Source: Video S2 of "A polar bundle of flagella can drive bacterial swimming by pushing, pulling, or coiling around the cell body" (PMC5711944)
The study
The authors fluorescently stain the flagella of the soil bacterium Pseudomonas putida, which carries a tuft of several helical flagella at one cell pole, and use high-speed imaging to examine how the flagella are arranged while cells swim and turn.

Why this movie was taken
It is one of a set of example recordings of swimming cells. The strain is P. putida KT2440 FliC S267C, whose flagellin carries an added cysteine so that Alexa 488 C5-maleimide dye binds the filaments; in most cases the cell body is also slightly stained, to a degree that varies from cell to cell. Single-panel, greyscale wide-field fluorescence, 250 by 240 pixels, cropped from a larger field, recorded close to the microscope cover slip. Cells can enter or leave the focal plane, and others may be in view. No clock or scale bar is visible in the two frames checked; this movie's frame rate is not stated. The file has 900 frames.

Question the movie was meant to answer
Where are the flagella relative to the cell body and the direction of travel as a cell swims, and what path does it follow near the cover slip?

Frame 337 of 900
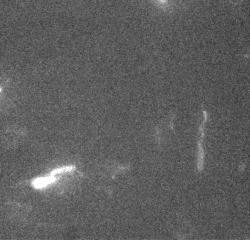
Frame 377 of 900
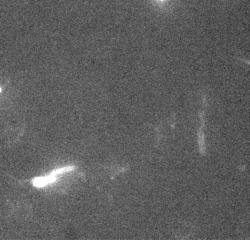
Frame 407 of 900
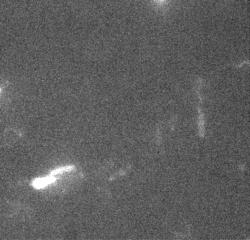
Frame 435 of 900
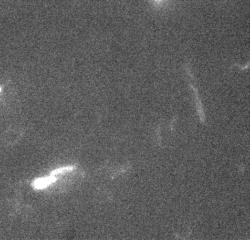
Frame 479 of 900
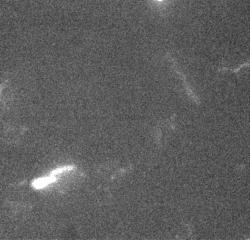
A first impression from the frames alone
Turning of the second cell seems coupled to its focus: straight when the tuft is sharp, curving left when it is blurred. Frames: the tuft is crisp to about frame 337 and the path is nearly straight. It blurs from about 360-411, then the axis swings left by roughly 40 degrees by about 517, the fastest turning in the movie. As the tuft sharpens at about 616-745, turning almost stops. As it fades again from about 770, a further left turn follows, to about 822. Projected length hardly changes, so tilt is small. Established: rotation-translation coupling that bends swimmers near a wall weakens steeply with distance. Inference: if wall drag causes the turn, blur probably means descent toward the glass, with the focal plane slightly above it. That is opposite to note 6, which took fading as movement away from glass. Counter-evidence: at about 822-899 the cell is faintest, yet its axis shows little further net turn.

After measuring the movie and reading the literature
One puller turned left with tuft tilted glassward
One bacterium pulled by its flagella turned left fastest while its leading flagella were out of focus, apparently on the glass side, and its body stayed sharp; whether this tilt causes the turn is untested, and other cells gave weak or no support.

Pseudomonas putida can swim tuft-first. Near glass such pullers bend left, which the paper explains by wall torque. The first reader saw one puller turn when blurred and go straight when sharp, and inferred descent towards the glass.

Two things must be said first. Height was never measured, so the proposed cause is untested. And significant coupling between turning and defocus appears in one of four pullers scored.

In that cell the sequence is real. The tuft is sharp and the path straight until about frame 337; the axis swings left at 79 degrees per 100 distinct frames at 407-517; it almost stops at 616-745, resumes at 770-822, and stops again while the cell is faintest. Turning follows tuft width overall (r=0.86), but after frame 520 the correlation is 0.17. One event carries it.

The description needs correcting. During the fast turn only the leading tuft blurs; the body is at its sharpest. That is tilt, not sinking of the whole cell. The axis even turns slightly right in the crisp phase.

To ask which way it tilts, I used the slant of the tuft strands, since an out-of-focus helix shows mainly the strands nearest focus. A simulation gives the sign, and the paper states the rule, though I could not calibrate it on its example. Slant has the glass-side sign in 17 of 17 blocks and peaks in the fast turn. It correlates with turning at 0.88, and at about 0.77 after the main event by arithmetic on the printed values. This test was chosen after seeing the data. At 616-700 slant is 0.51 with almost no turning.

Other cells are mixed. A second puller in this movie has the same slant sign in 7 of 7 blocks but no significant coupling. The S8 puller turns left with glass-side slant in 8 of 8 blocks, yet rate does not follow slant and tuft width goes the wrong way. The S3 puller has opposite slant in 4 of 4 blocks but turns left in two. The S1 pusher circles fastest when slant is small and swims straight at 940-979 with good focus and slant 0.4.

Fig. 1 draws this cell's curve without tilt or focus. That curvature weakens with distance is an accepted prediction. What may be new is one run in which front-only tilt and turning change together. Tuft on the glass side: 0.75. Tilt or nearness as cause: 0.35. Coincidence remains at least as likely. Depth-resolved tracking of many pullers would decide.

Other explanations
1) Coincidence of one turn with one tilt (rotational diffusion, flow, neighbours): 0.4. For: blur coupling fails after frame 520; 3 of 4 pullers show no significant coupling. Against: slant coupling in cell 2 beats all 16 shifts and remains after the main event (post hoc).
2) Whole cell sinks (first reader's version): 0.1 for the main turn. For: glass-side slant; mean width r=0.71 with axis turning. Against: the body is sharpest during the turn.
3) Tuft rises from the glass (earlier note): 0.1-0.2. For: side was inferred, not calibrated. Against: slant sign.
4) Change in bundle shape or motor speed: 0.1, untested.
5) Artefact of fading, rolling shutter or repeats: below 0.1. Background and a stationary halo fell about 0.5-3%; slant is largest when the cell is near vertical and absent in the body; no repeats. Low signal does make the last frames (822-899, slant 0.38 [0.14-0.66]) unreliable.

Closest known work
Nearest opened: PMC5711944 (source). Same: left-bending pullers, wall torque, handedness-focus rule. Left as new: variation within one run and the front-only defocus, in one cell.
PMC5155295 (opened, passages): P. aeruginosa; states that theory predicts less curvature and more speed further from the surface. Same principle; no flagella imaged, no tilt.
PMC13507449 (opened, passages): P. putida modes in shear at 5 and 20 um; about alignment, not height-resolved curvature.
PMC4438609 and PMC3909247: abstracts only (wall slip and circling; holographic 3D tracking). Older Vibrio and Caulobacter near-wall papers are recalled from memory, not found in the search, so prior reports cannot be excluded.

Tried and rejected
Blur as a general marker of turning: contradicted by S1 and S8. Whole-cell blur: rear width disagrees. Slant as a general predictor of turn rate: fails in S1 and S8, not significant in cell 3 and S3. Calibrating slant on Video S5: too faint and irregular, only viewed. S1 after frame 1000: fit hits its length and width limits, so its reversed slant at exit (-0.3) is weak evidence; the entry value is only -0.1. S9: viewed only. Bleaching.

